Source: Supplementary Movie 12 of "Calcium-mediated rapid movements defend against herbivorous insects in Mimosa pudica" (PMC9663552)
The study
The authors made transgenic Mimosa pudica expressing the calcium sensor GCaMP6f, touch or wound the leaves, and record cytosolic calcium, surface potential and leaflet movement together, with and without drugs that interfere with calcium.

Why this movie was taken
It is the treated half of a pair; an untreated leaf is the control. This leaf took up 50 mM La3+, a calcium channel blocker, through its petiole for 2-3 h, then recovered for at least 1 h. It lies upside down under a fluorescence stereomicroscope. Left panel: GCaMP6f fluorescence in false colour (no colour key shown), with two recording electrodes on the rachilla, the axis bearing the leaflets; a white arrow labelled "wounding" marks the leaflet wounded with scissors. Right panel: graph over 60 s of calcium change (ΔF/F0, red, left axis) and surface potential (mV, blue, right axis), two traces each. Fluorescence was acquired every 0.2 s; the clock runs from 0.0 to 59.8 s after wounding. No scale bar is visible.

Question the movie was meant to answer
In a La3+-treated leaf, what do calcium, surface potential and the leaflets do after wounding, towards the tip side of the rachilla?

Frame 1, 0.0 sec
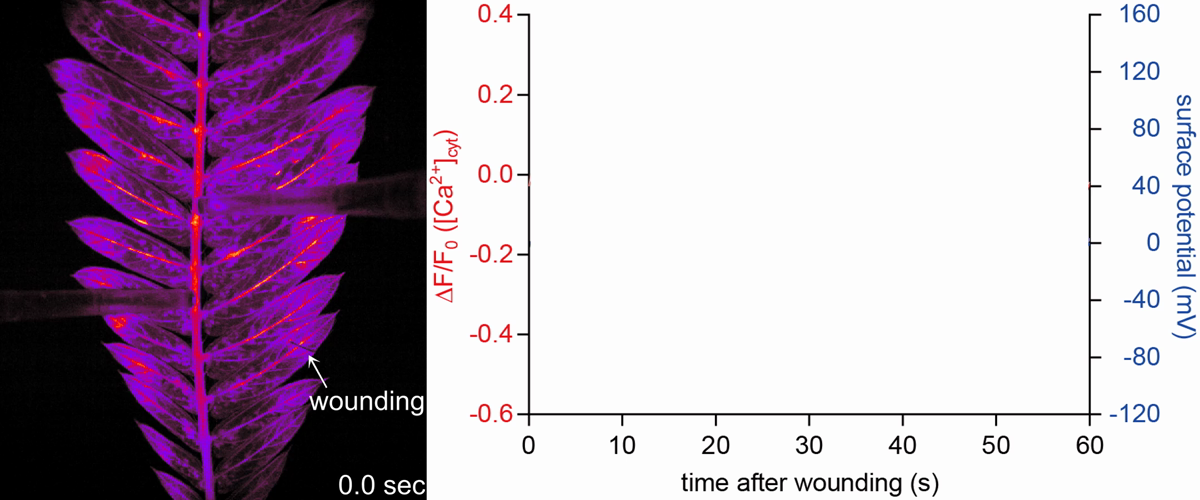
This is a pinna of a Mimosa leaf: paired leaflets on a rachilla, each joined to it by a tiny pulvinus, the motor organ. In an untreated leaf, wounding is known to trigger a cytosolic Ca2+ rise and an electrical signal that travel along the rachilla, probably through its vascular tissue. When they reach a pulvinus, its motor cells lose ions and water, turgor falls on one side, and the leaflet folds. La3+ blocks Ca2+-permeable channels, so this leaf tests whether voltage change and movement can still spread when Ca2+ entry is impaired. The two electrodes touch the rachilla at successive distances from the wounded leaflet, on the side toward which the leaflets slant, which I take to be the tip, so a travelling signal should reach the nearer one first.

At time zero the cut has just been made: a thin dark slit already crosses the midvein of the wounded leaflet. The rest of the leaf is still at rest. The leaflets are spread open, so their motor cells are presumably turgid, and the traces have not begun. GCaMP6f is brightest in the rachilla, especially where leaflets attach, and in the midveins, with no flare yet at the wound. In the paired untreated leaf, the cut tissue already carries bright spots at this moment. The resting pattern need not mean higher Ca2+ there, because sensor expression and tissue thickness also set raw brightness. Open leaflets also argue that La3+ uptake did not itself leave them folded.

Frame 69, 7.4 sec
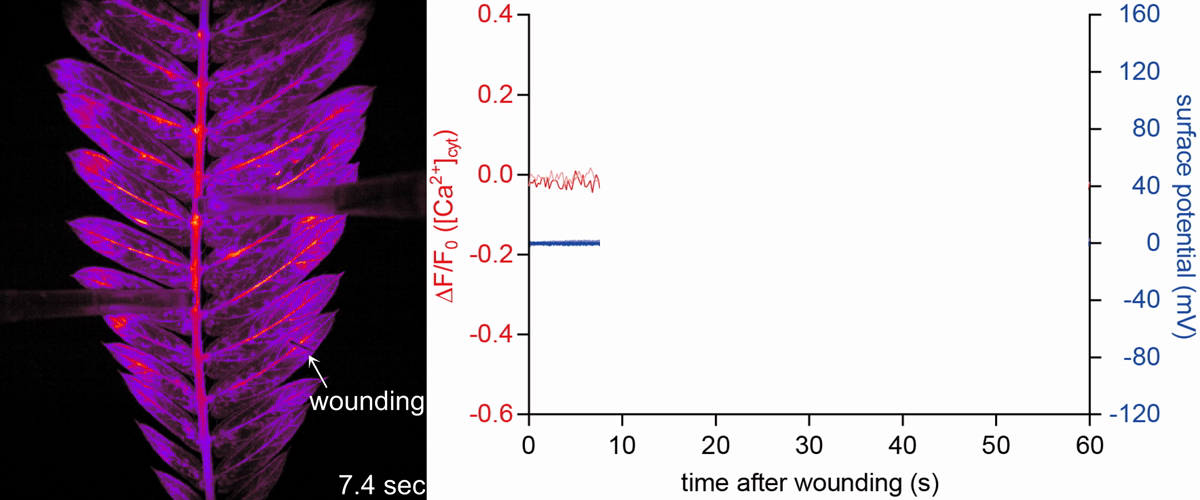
The cut has disturbed only the wounded leaflet so far. The slit has opened wider as the cut edges draw apart, and GCaMP6f has brightened slightly in the tissue and veins on both sides of it. This may be a small local Ca2+ rise, though tissue moving as the slit opens could contribute. The outer lamina and margin of the same leaflet have begun to fade faintly. No wave enters the rachilla, both Ca2+ traces only fluctuate at or just below zero, and both surface potentials stay flat near 0 mV. No leaflet folds; the wounded one and its neighbours only shifted very slightly in the first seconds, so their pulvini have apparently kept their turgor.

This silence is not yet decisive. In the paired untreated leaf, the rachilla first brightens beside the cut leaflet at about 7.4 s and the signal reaches the electrodes only between about 8.5 and 10 s. La3+ may be stopping the signal close to the wound, by preventing the Ca2+ entry needed to relay it, but a signal still on its way along the leaflet would look the same.

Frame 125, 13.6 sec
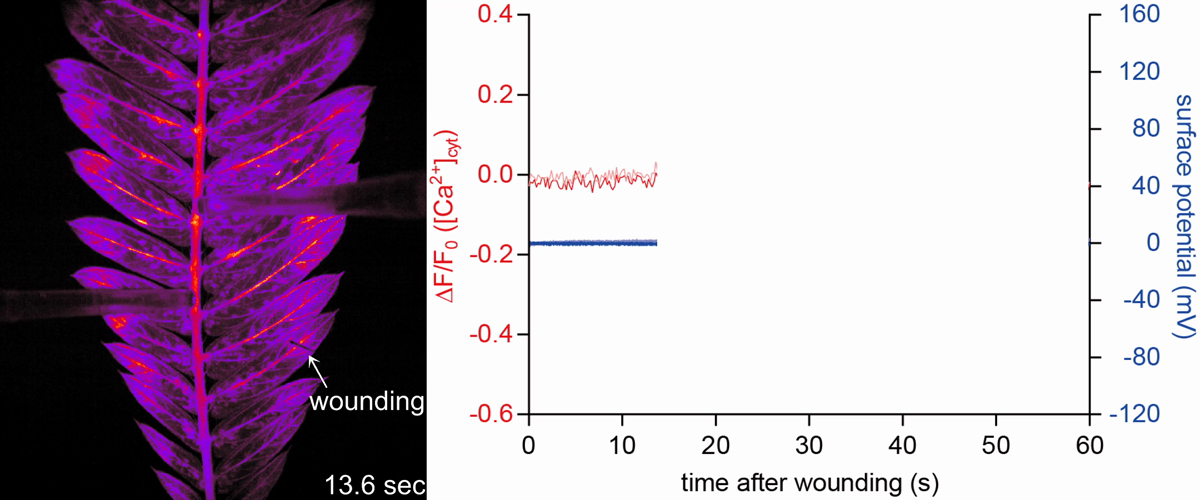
The leaf outside the wounded leaflet remains unresponsive almost 14 s after the cut, which makes a merely delayed fast signal unlikely. By this time in the paired untreated leaf, both electrodes had registered a Ca2+ rise and a surface potential swing of about 100 mV, and leaflets were folding. Here GCaMP6f shows no rise spreading into the rachilla. Both Ca2+ traces still fluctuate around or just below zero, and the small upward tick ending one of them is too brief and too close to the noise to count as a Ca2+ rise. The surface potentials stay near 0 mV. One creeps up by perhaps a millivolt or two, more like slow electrode drift than an action potential.

In the wounded leaflet, the slight brightening beside the cut has grown but stays beside it, while the outer lamina away from the cut keeps fading. The fading could come from local water loss or flooding of air spaces, a change in leaflet tilt, or a fall in Ca2+; GCaMP6f brightness alone cannot separate these. No leaflet folds, so any pressure change released by cutting has evidently not been enough to trigger the motor cells. If the brightening is Ca2+, the wound was sensed locally and it is spread that failed.

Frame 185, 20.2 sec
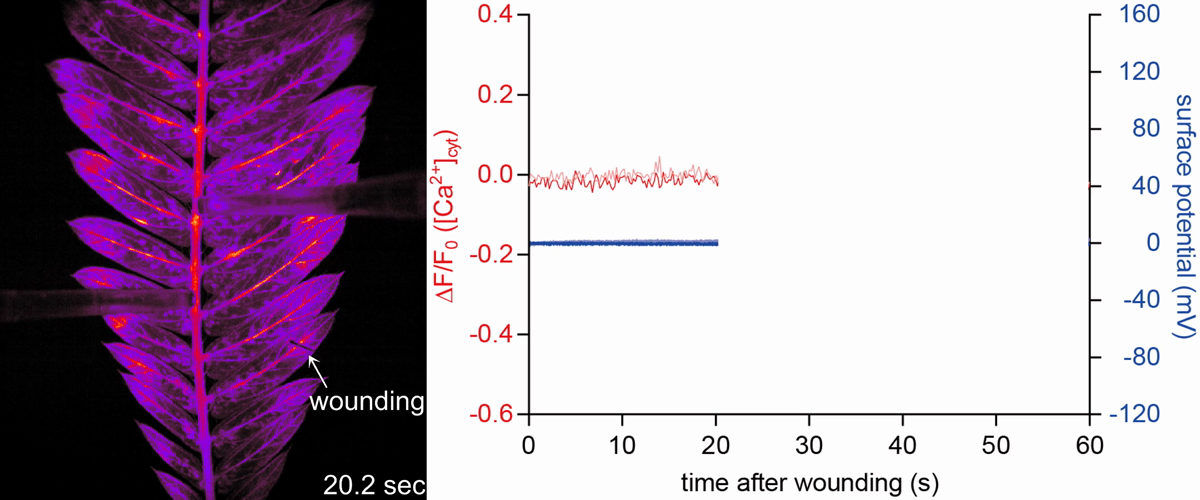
The leaf beyond the wounded leaflet stays at rest through 20 s, with no sign that the wound has started a travelling signal. The small upward tick in one Ca2+ trace peaked near 0.05 at about 14 s and fell back to baseline within roughly a second. The other Ca2+ trace did not follow and neither surface potential moved, so it was most likely noise rather than a weak Ca2+ wave. The slight offset between the two voltage traces has not grown into a depolarisation.

The leaflets hold their spread posture, including the wounded one and its neighbours, so the pulvinar motor cells have apparently still not lost turgor. The wounded leaflet's lamina goes on fading along its margins and tip while neighbouring leaflets hold their brightness, so the damage is felt only within that leaflet. The weak brightening beside the cut has levelled off without advancing. The longer silence strengthens the case that La3+ stops the signal before it reaches the nearer electrode, rather than merely slowing it. Because Ca2+ and voltage are both silent at the electrodes, this leaf alone cannot show which normally drives the other.

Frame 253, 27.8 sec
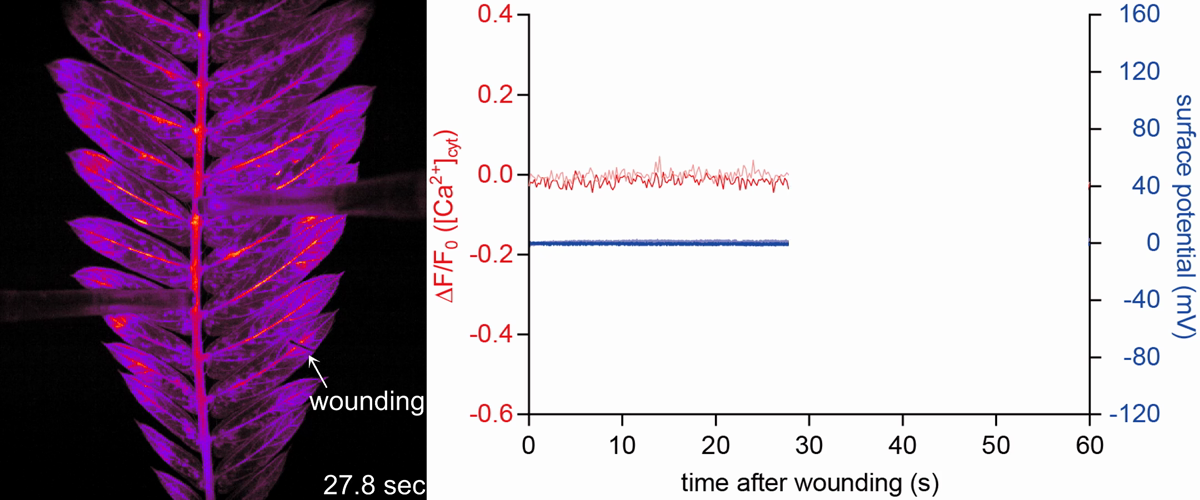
The rachilla and pulvini did not visibly respond over this interval, and by almost 28 s even a slower kind of wound signal is becoming unlikely. In the paired untreated leaf, the first spike was followed by a second, slower negative swing of about 60 mV, with a renewed Ca2+ rise, which passed both electrodes between about 15 and 25 s. Nothing like it appears here. In Mimosa, a wound-triggered variation potential slower than the action potential is thought to follow chemicals moving in the xylem (PMC7284940), so in this leaf either no such chemicals arrived or the cells could not respond to them.

GCaMP6f shows no rise in the rachilla. One Ca2+ trace ticked up again near 24 s, to about 0.04, and fell straight back without the other trace or either voltage following. Its recurrence supports reading both ticks as noise. The surface potentials stay near 0 mV, and the leaflets remain open, so their pulvini have apparently not lost turgor. The wounded leaflet's outer lamina is now plainly dimmer than at the start, though its midvein near the cut is not. La3+ block of Ca2+ entry remains the likeliest cause.

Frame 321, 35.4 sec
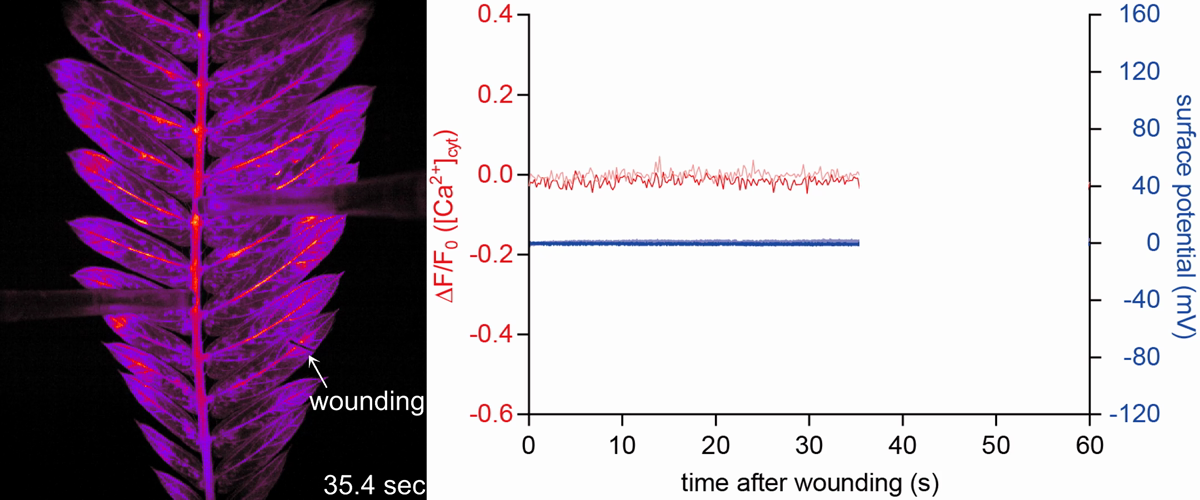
The cut has still not recruited the rachilla or any pulvinus between about 28 and 35 s. One Ca2+ trace dipped briefly near 30 s while the other showed only small, short ticks. With no shared or sustained change, this is still noise. The surface potentials stay within about 2.5 mV of zero, whereas the same kind of electrode recorded a spike of about 100 mV in the paired untreated leaf. The leaflets keep their open posture, so the motor cells have apparently kept their turgor. Only the wounded leaflet changes, its lamina still slowly fading away from the cut.

La3+ is thought to act mainly from outside the cell, on plasma-membrane channels. If so, the silence suggests that release from internal Ca2+ stores does not replace the missing entry in the rachilla, perhaps because entry is needed to trigger that release. A small Ca2+ rise confined to a few vascular cells could be lost in the averaged signal, but it has not produced a detectable voltage change or leaflet movement.

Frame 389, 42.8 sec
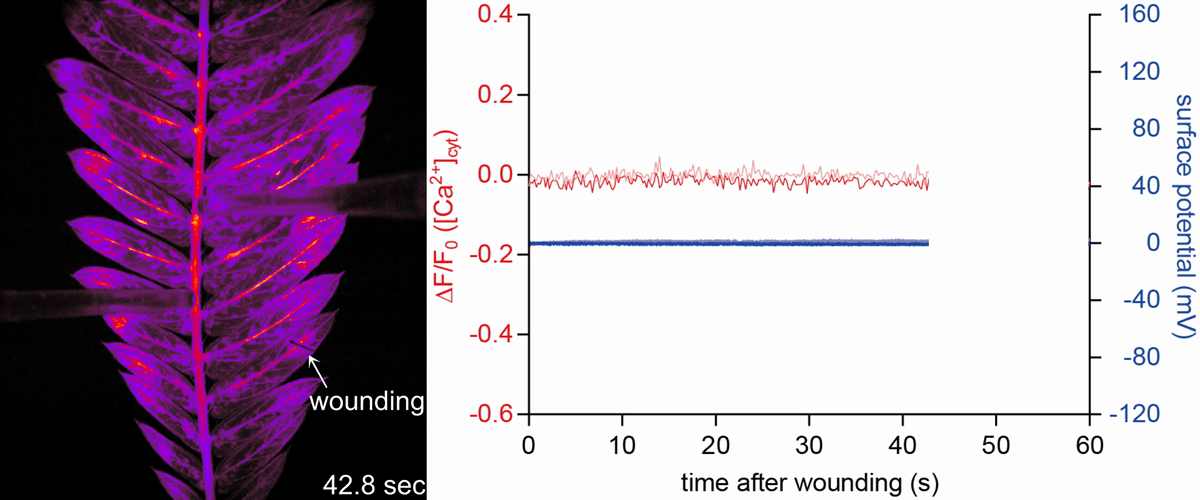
No Ca2+ wave, voltage change or folding reached the rachilla between about 35 and 43 s. One Ca2+ trace ticked up near 41.6 s and fell straight back, with no matching rise in the other trace or in either surface potential, so like the earlier ticks it is probably noise. The wounded leaflet's margins continue to fade slowly, and its neighbours do not.

The open leaflets do not show whether La3+ also blocks the motor cells. In Mimosa, a Ca2+ rise in the pulvinus is thought to help trigger the ion efflux that lowers turgor, and small leaflet pulvini treated directly with La3+ gradually lose their ability to fold (PMC7284940), so La3+ could block that step too. Here, though, no signal was detected at either electrode, so the pulvini along the rachilla probably never received a trigger. Their stillness is explained by upstream failure alone; testing the motor cells would require stimulating a pulvinus directly.

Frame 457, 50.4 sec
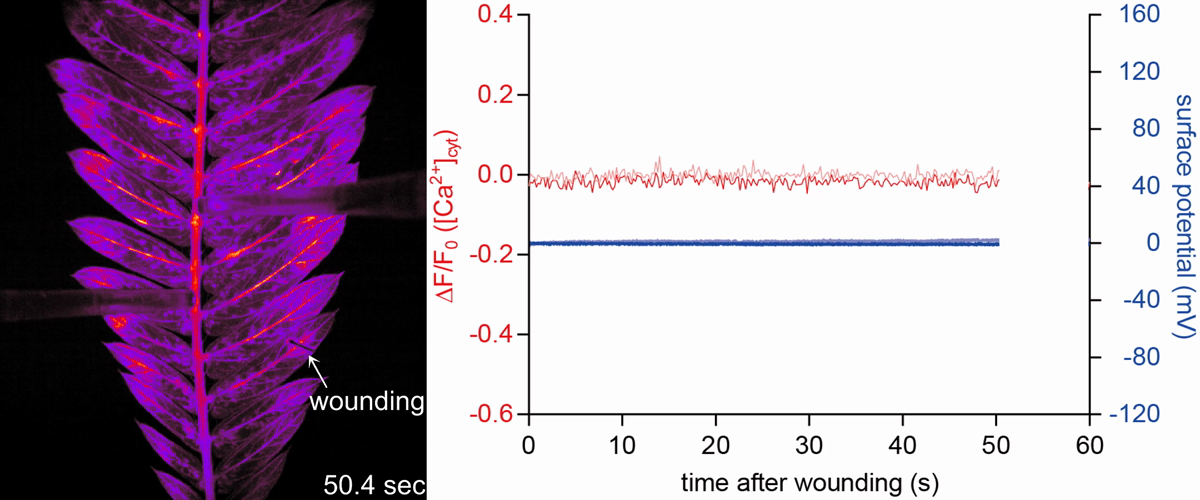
The rachilla still shows no sign of excitation between about 43 and 50 s. Both Ca2+ traces dipped together near 48 s, one of them to about -0.05, and recovered within about two seconds. Voltage did not move with them, so a brief shared change in imaging is more likely than a fall in cytosolic Ca2+ at both places at once.

One surface potential has crept a little further from the other, but only by a few millivolts over the whole recording. Surface electrodes usually register excitation of the cells beneath them as a negative swing, as they did in the paired untreated leaf, so this slow upward creep is unlikely to be a weakened wound potential and is probably electrode drift. The leaflets remain spread, so their pulvini have apparently kept their turgor. The wounded lamina keeps fading.

In Arabidopsis, the glutamate receptor-like channels GLR3.3 and GLR3.6 are essential for the vascular spread of wound-induced Ca2+ and electrical signals (PMC12411437), and La3+ strongly represses a leaf-to-leaf Ca2+ signal evoked by glutathione (PMC11850895). Related channels may be the target here, but La3+ is too unselective to identify them.

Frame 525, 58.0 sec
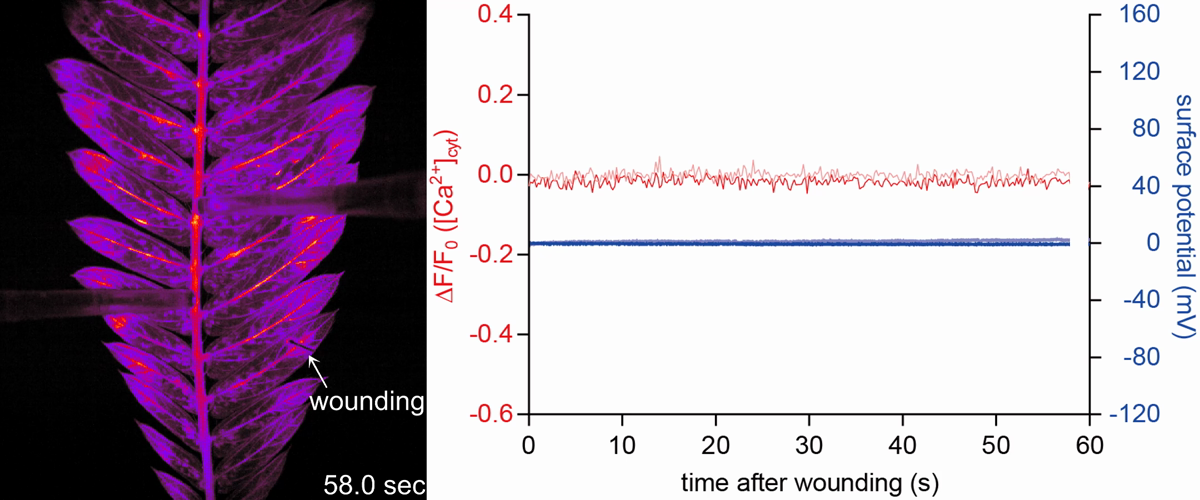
Nearly a full minute after the cut, no excitation has been detected in the rachilla toward the tip. Both Ca2+ traces ticked up near 53 s, about half a second apart, and one dipped near 55.5 s. Each change was well under 0.05, lasted less than about a second and had no voltage counterpart, so these look like noise. The surface potentials remain within a few millivolts of zero.

The leaflets are still spread, including the cut one, so their pulvinar motor cells have apparently kept the turgor that rapid folding would spend. Folding is thought to deter herbivores, so a leaf in this state would probably lose that quick defence although it has been damaged. The wound's effects stay inside the cut leaflet: its outer lamina is clearly faded, and a small bright rim has formed at the inner end of the slit. That rim could be a late local Ca2+ rise or curling cut tissue, and it does not spread.

The silence fits a need for Ca2+ entry early in wound signalling. The paired untreated leaf did respond, which points to La3+, but 50 mM could have blocked other channels or impaired excitability more generally.

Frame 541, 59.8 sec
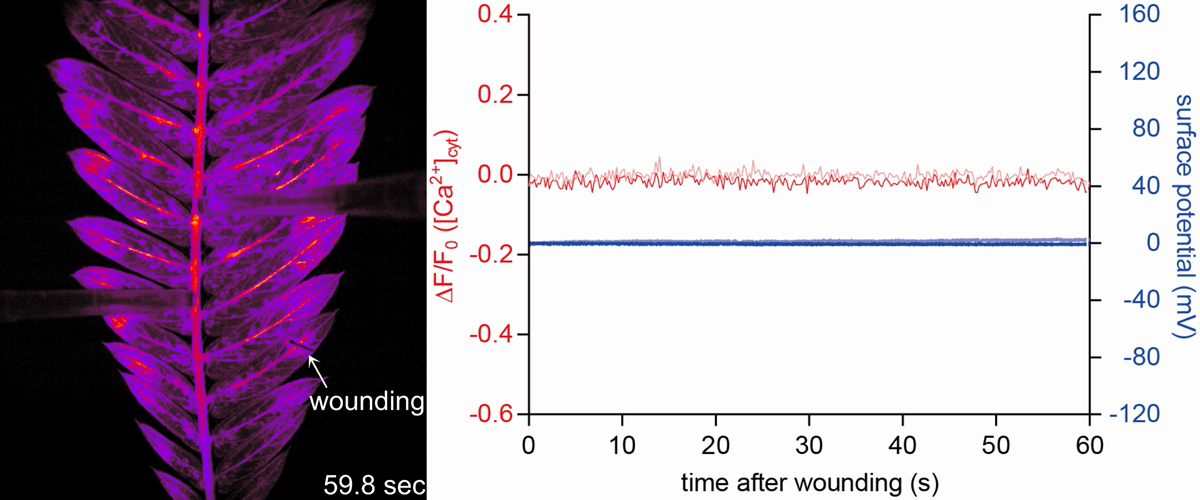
The recording ends with the wound signal undetected at either electrode. Both Ca2+ traces drift down slightly at the very end, one to about -0.04, within the size of earlier fluctuations and opposite in sign to a wound response. Both surface potentials stay flat to within a few millivolts. The leaflets are still spread, so their pulvinar motor cells have apparently kept their turgor.

Over the full minute, this La3+-treated leaf was cut but showed no Ca2+ wave, no electrical signal and no folding toward the tip. Its visible changes stayed within the wounded leaflet, where the slit opened, tissue beside it brightened slightly and the outer lamina faded. The simplest reading is that Ca2+ entry is needed to pass the signal out of the wounded leaflet and along the rachilla, and that without it the pulvini receive no trigger. The untreated leaf, which responded within 10 s, supports this, but it remains an inference from one leaf of each kind. It does not exclude a more general loss of excitability or a response later than a minute.

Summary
In Mimosa, wounding normally starts Ca2+ and electrical signals that travel along the rachilla. On reaching a leaflet's pulvinus, they trigger ion and water loss from its motor cells, and the leaflet folds. This leaf had taken up La3+, which blocks Ca2+-permeable channels.

At 0.0 s the leaflets were open and a thin slit already marked the cut. Over the next seconds the slit opened, and GCaMP6f brightened slightly in the tissue bordering it, levelling off by about 14 s. This may be a weak local Ca2+ rise. The outer lamina of the wounded leaflet faded steadily through the minute, while its neighbours did not. No wave entered the rachilla. Through 59.8 s both Ca2+ traces fluctuated around or just below zero. Upticks in one of them, near 0.05 at about 14 s and 0.04 at about 24 s, lasted about a second or less and had no counterpart in the other trace or in voltage, so they were probably noise. Both surface potentials stayed within a few millivolts of zero. No leaflet folded, so the motor cells apparently kept their turgor. La3+ probably kept any signal from leaving the wounded leaflet, so the pulvini had no trigger.

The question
After wounding, this La3+-treated leaf showed no detectable Ca2+ rise in the rachilla, no electrical signal and no leaflet folding toward the tip within a minute. The movie answers that descriptive question clearly for this leaf. The slit, visible from 0.0 s, confirms the cut, and the frames at 35.4, 50.4 and 59.8 s show flat traces and open leaflets.

The paired untreated leaf (Supplementary Movie 10) responded: its rachilla brightened at about 7.4 s, and a Ca2+ rise and a surface swing of about 100 mV passed both electrodes between about 8.5 and 10 s. Its leaflets folded, and a slower swing of about 60 mV followed between about 15 and 25 s. Both the fast and the slow signals are therefore missing here. The contrast points to La3+, but from one leaf of each kind. The movie cannot show whether Ca2+ normally drives the voltage change, or exclude a general loss of excitability.

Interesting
1. Tissue on both sides of the cut brightened slightly over about the first 14 s, and a small bright rim formed at the slit's inner end after about 50 s. If this is Ca2+, the wound was sensed locally and spread failed rather than initiation. Tissue moving as the slit opened is the main alternative. Confidence that the brightening is there is good; confidence that it is Ca2+ is low. Image the cut edge at higher magnification with a ratiometric sensor, with and without La3+.

2. The outer lamina of the wounded leaflet faded steadily, starting within about 10 s and sparing the midvein near the cut. It could be water loss or flooding of air spaces, leaflet tilt, or a fall in Ca2+. The fading is clear, its cause unknown; another La3+-treated leaf (Supplementary Movie 11) did not show it as strongly. Compare with a Ca2+-insensitive fluorescent protein.

3. The cut leaflet's own pulvinus did not fold, despite being on the damaged leaflet itself. Any pressure change from the cut was apparently insufficient, or its motor cells were blocked too; small leaflet pulvini treated with La3+ are known to lose their ability to fold (PMC7284940). I am sure of the stillness, unsure of the cause. Stimulate that pulvinus directly, and cut closer to it.

